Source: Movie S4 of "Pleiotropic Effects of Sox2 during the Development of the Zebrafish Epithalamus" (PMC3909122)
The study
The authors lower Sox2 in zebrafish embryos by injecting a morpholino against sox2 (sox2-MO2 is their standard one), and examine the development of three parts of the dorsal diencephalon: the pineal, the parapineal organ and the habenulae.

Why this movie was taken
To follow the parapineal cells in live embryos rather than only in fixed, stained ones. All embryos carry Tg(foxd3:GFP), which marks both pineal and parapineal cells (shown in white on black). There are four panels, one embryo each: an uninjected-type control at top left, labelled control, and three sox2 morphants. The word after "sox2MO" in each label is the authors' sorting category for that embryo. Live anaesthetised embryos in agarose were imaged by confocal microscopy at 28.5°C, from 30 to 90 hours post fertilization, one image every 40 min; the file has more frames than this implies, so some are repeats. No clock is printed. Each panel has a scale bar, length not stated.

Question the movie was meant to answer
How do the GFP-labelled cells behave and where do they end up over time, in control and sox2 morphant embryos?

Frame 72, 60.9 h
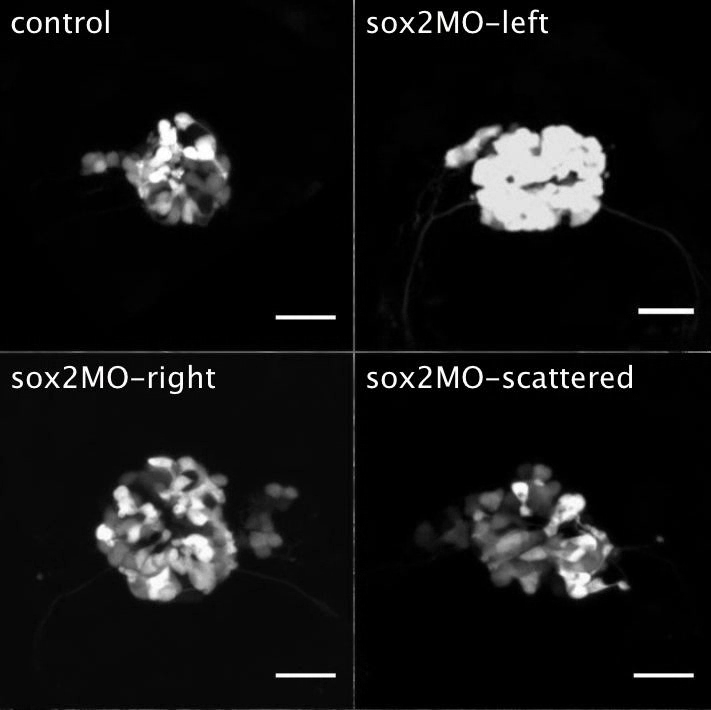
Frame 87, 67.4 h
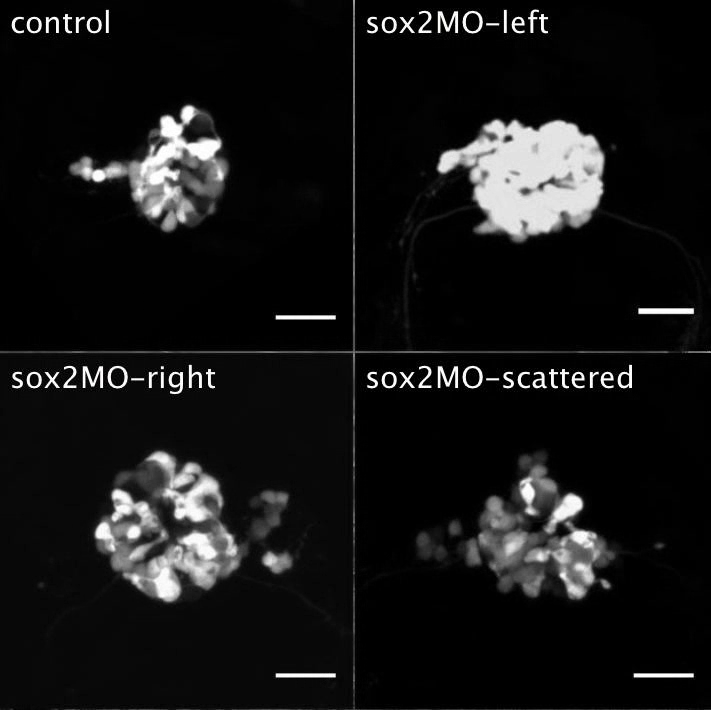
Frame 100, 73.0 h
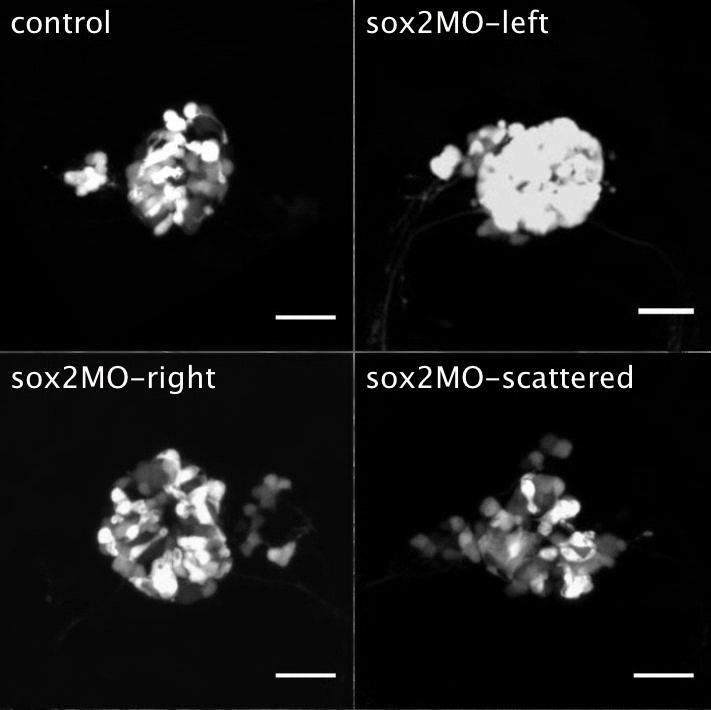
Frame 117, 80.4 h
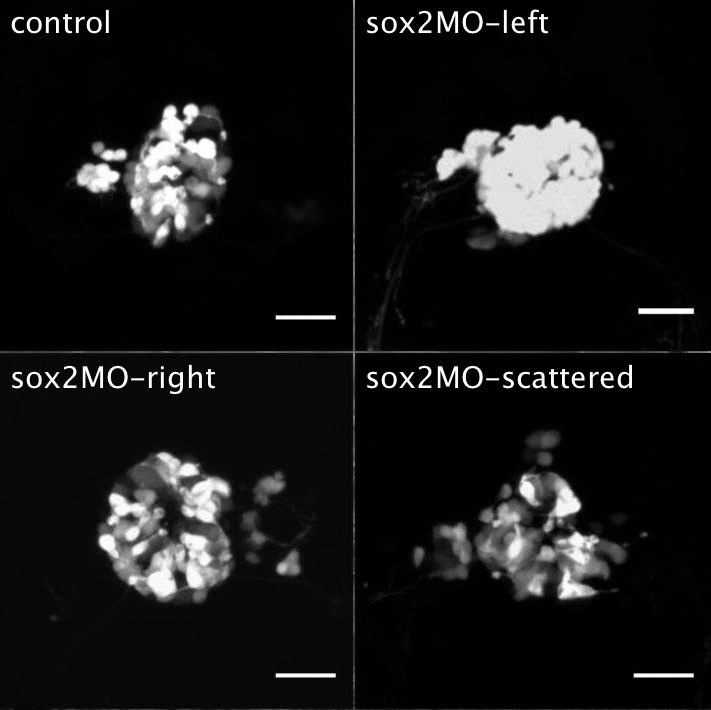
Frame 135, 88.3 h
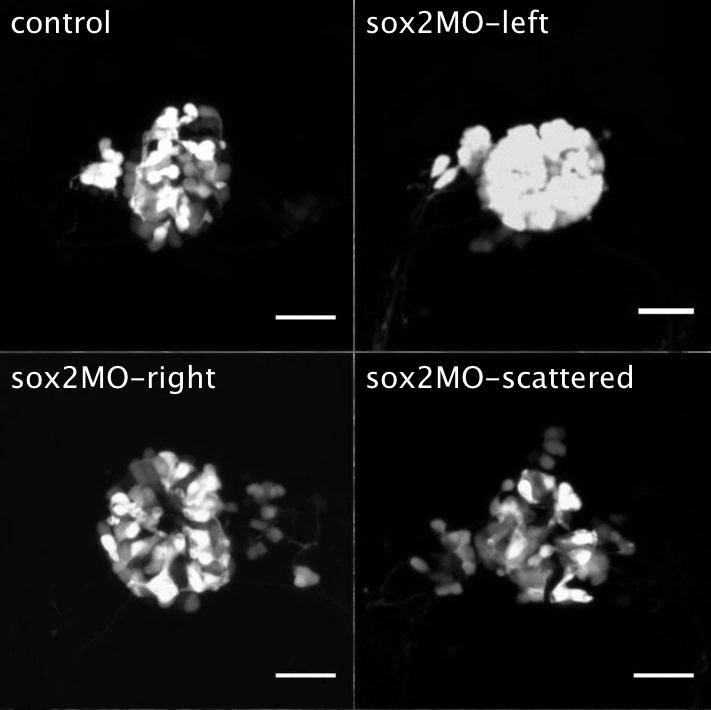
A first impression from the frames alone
Parapineal-like cells use several exits in one embryo, including an anterior midline route. Cells on the left become visible first (about 53-61 h). A few cells then leave the anterior tip and form a detached string along the midline by 73-90 h, while dim cells lie beyond the right flank. The anterior string keeps roughly one heading, so this is not random dispersal. Inference: cells may divide between left and right cues, or move straight ahead when no lateral cue dominates. The normal route is lateral, so an anterior route would be unusual. Identity is unproven, because GFP also marks pineal cells.

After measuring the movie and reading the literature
Stray cells exit forward in one sox2-depleted fish
In the one sox2-depleted zebrafish embryo sorted as "scattered", glowing cells collect to the left of the pineal gland and two or three others of unproven type squeeze out of its front tip into a short string, while the faint cells on the right simply light up there and are never seen to leave.

The parapineal normally leaves the front of the pineal as one compact group and settles on the left. The question is whether, in the embryo sorted as scattered, cells leave by three routes, including straight ahead. Two of the three are seen, in 1 of 4 embryos. What the cells are could not be tested: the reporter marks pineal and parapineal alike, and the movie is a one-colour projection.

On the left, a faint patch becomes visible beside the pineal at frames 48-54, brightens and spreads, with fine neurites later. At the front, a soma on the tip at frame 52 bulges forward and is joined by smaller ones; from frame 99 two or three are detached. The leading edge advances about one scale bar while the pineal hardly shifts. Deep-stretched views show nothing similar in front of the other three pineals.

Several measurements went against the first reader. The anterior bulge starts at about the same time as the left group. The string does not keep moving: its front pair stays put from frame 108 to 132. Detachment falls in one large step between frames 96 and 99, and time points may be missing (83 distinct images). The right-hand cells are not seen to exit: they light up beside the pineal between frames 93 and 108, and end slightly closer to it. The brightest dot there is a neurite bead. The left group also first appears already off the pineal, so earlier unseen migration on the right is not excluded.

One result weakens my own reading. In both other morphants, dim cells emerge at the back of the pineal, about two or three in one and one in the other. Shedding or late lighting of pineal cells is therefore a serious rival for the anterior cells, at about 40%. I still lean, at about 50%, to loss of cohesion of the parapineal, as the authors propose: they describe misguided, disconnected cells, with reduced tbx2b and broader fgf8a, and parapineal precursors occupy the anterior end of the anlage. Choice between left and right cues is untested, and the stall speaks against steady forward guidance.

The paper's model and table allow only left, right or bilateral, and Fig 8J shows only an attached anterior nub. Parapineal neurons at or near the midline are known when Tbx2b or Notch function is lowered. What is left as new is the forward detachment of two or three cells in one embryo. A gfi1ab or sox1a stain on several scattered embryos at 3-4 days would settle their identity.

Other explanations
1. Anterior cells are pineal cells extruded from, or lighting up at the edge of, a disorganised pineal (about 40%). For: GFP marks pineal cells too; dim cells emerge posteriorly in 2 of 2 other morphants; this pineal is the most irregular. Against: only in the scattered embryo do such cells separate clearly and form a string. Only a marker would decide.

2. For the right-hand cells alone: late GFP onset in place, or cells rising into the imaged depth (about 65%). For: brightness rises from about 1 to 18 near a fixed place, then slight inward shift. Against: the left group also first appears dim and already off the pineal, so earlier unseen migration is not excluded.

3. Active guidance along a distinct anterior route (about 5%). For: one overall heading. Against: stall from f108 to f132.

4. Drift, rotation or display artefact for the anterior string (under 5%). Against: body shift 0.3 px across f96-f99. A depth component cannot be excluded in projection.

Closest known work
Nearest: PMC3909122 (source, opened): same embryo, same scattering conclusion. Left as new: only that 2-3 cells detach forward, in one embryo.

PMC4958332 (opened): parapineal neurons scored as normal, bilateral, mixed or medial when Flh, Tbx2b or Nr2e3 function is lowered; precursors at the anterior end of the anlage. Same: some cells migrate, others stay medial. Differs: scored larvae, no detached anterior string in the passages read, no sox2.

PMC6733574 (opened): with Notch loss the parapineal stays at the midline or goes right more often. Differs: scored as mean position of the group, not cells leaving by several ways.

PMC9780773 (opened): parapineal cell groups scattered along the posterior border of the left habenula at later normal stages. Differs in stage and place.

PMC6677535 (opened): as few as two parapineal cells alter the adjacent habenula; relevant to consequence only.

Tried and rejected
- Drift as the cause: rejected by registration with a known-shift control and across f96-f99.
- The bright dot on the right as a migrating cell: it is a bead on a neurite visible from f50.
- Ordering of exits (left, then anterior): both begin at about f48-54; only anterior detachment is later.
- My earlier statement that the other morphant pineals stay compact: withdrawn, because dim cells emerge posteriorly in both.
- Region areas in poorly segmented frames: discarded.
- Repeat in other movies: none carries foxd3:GFP or is live, by legend.

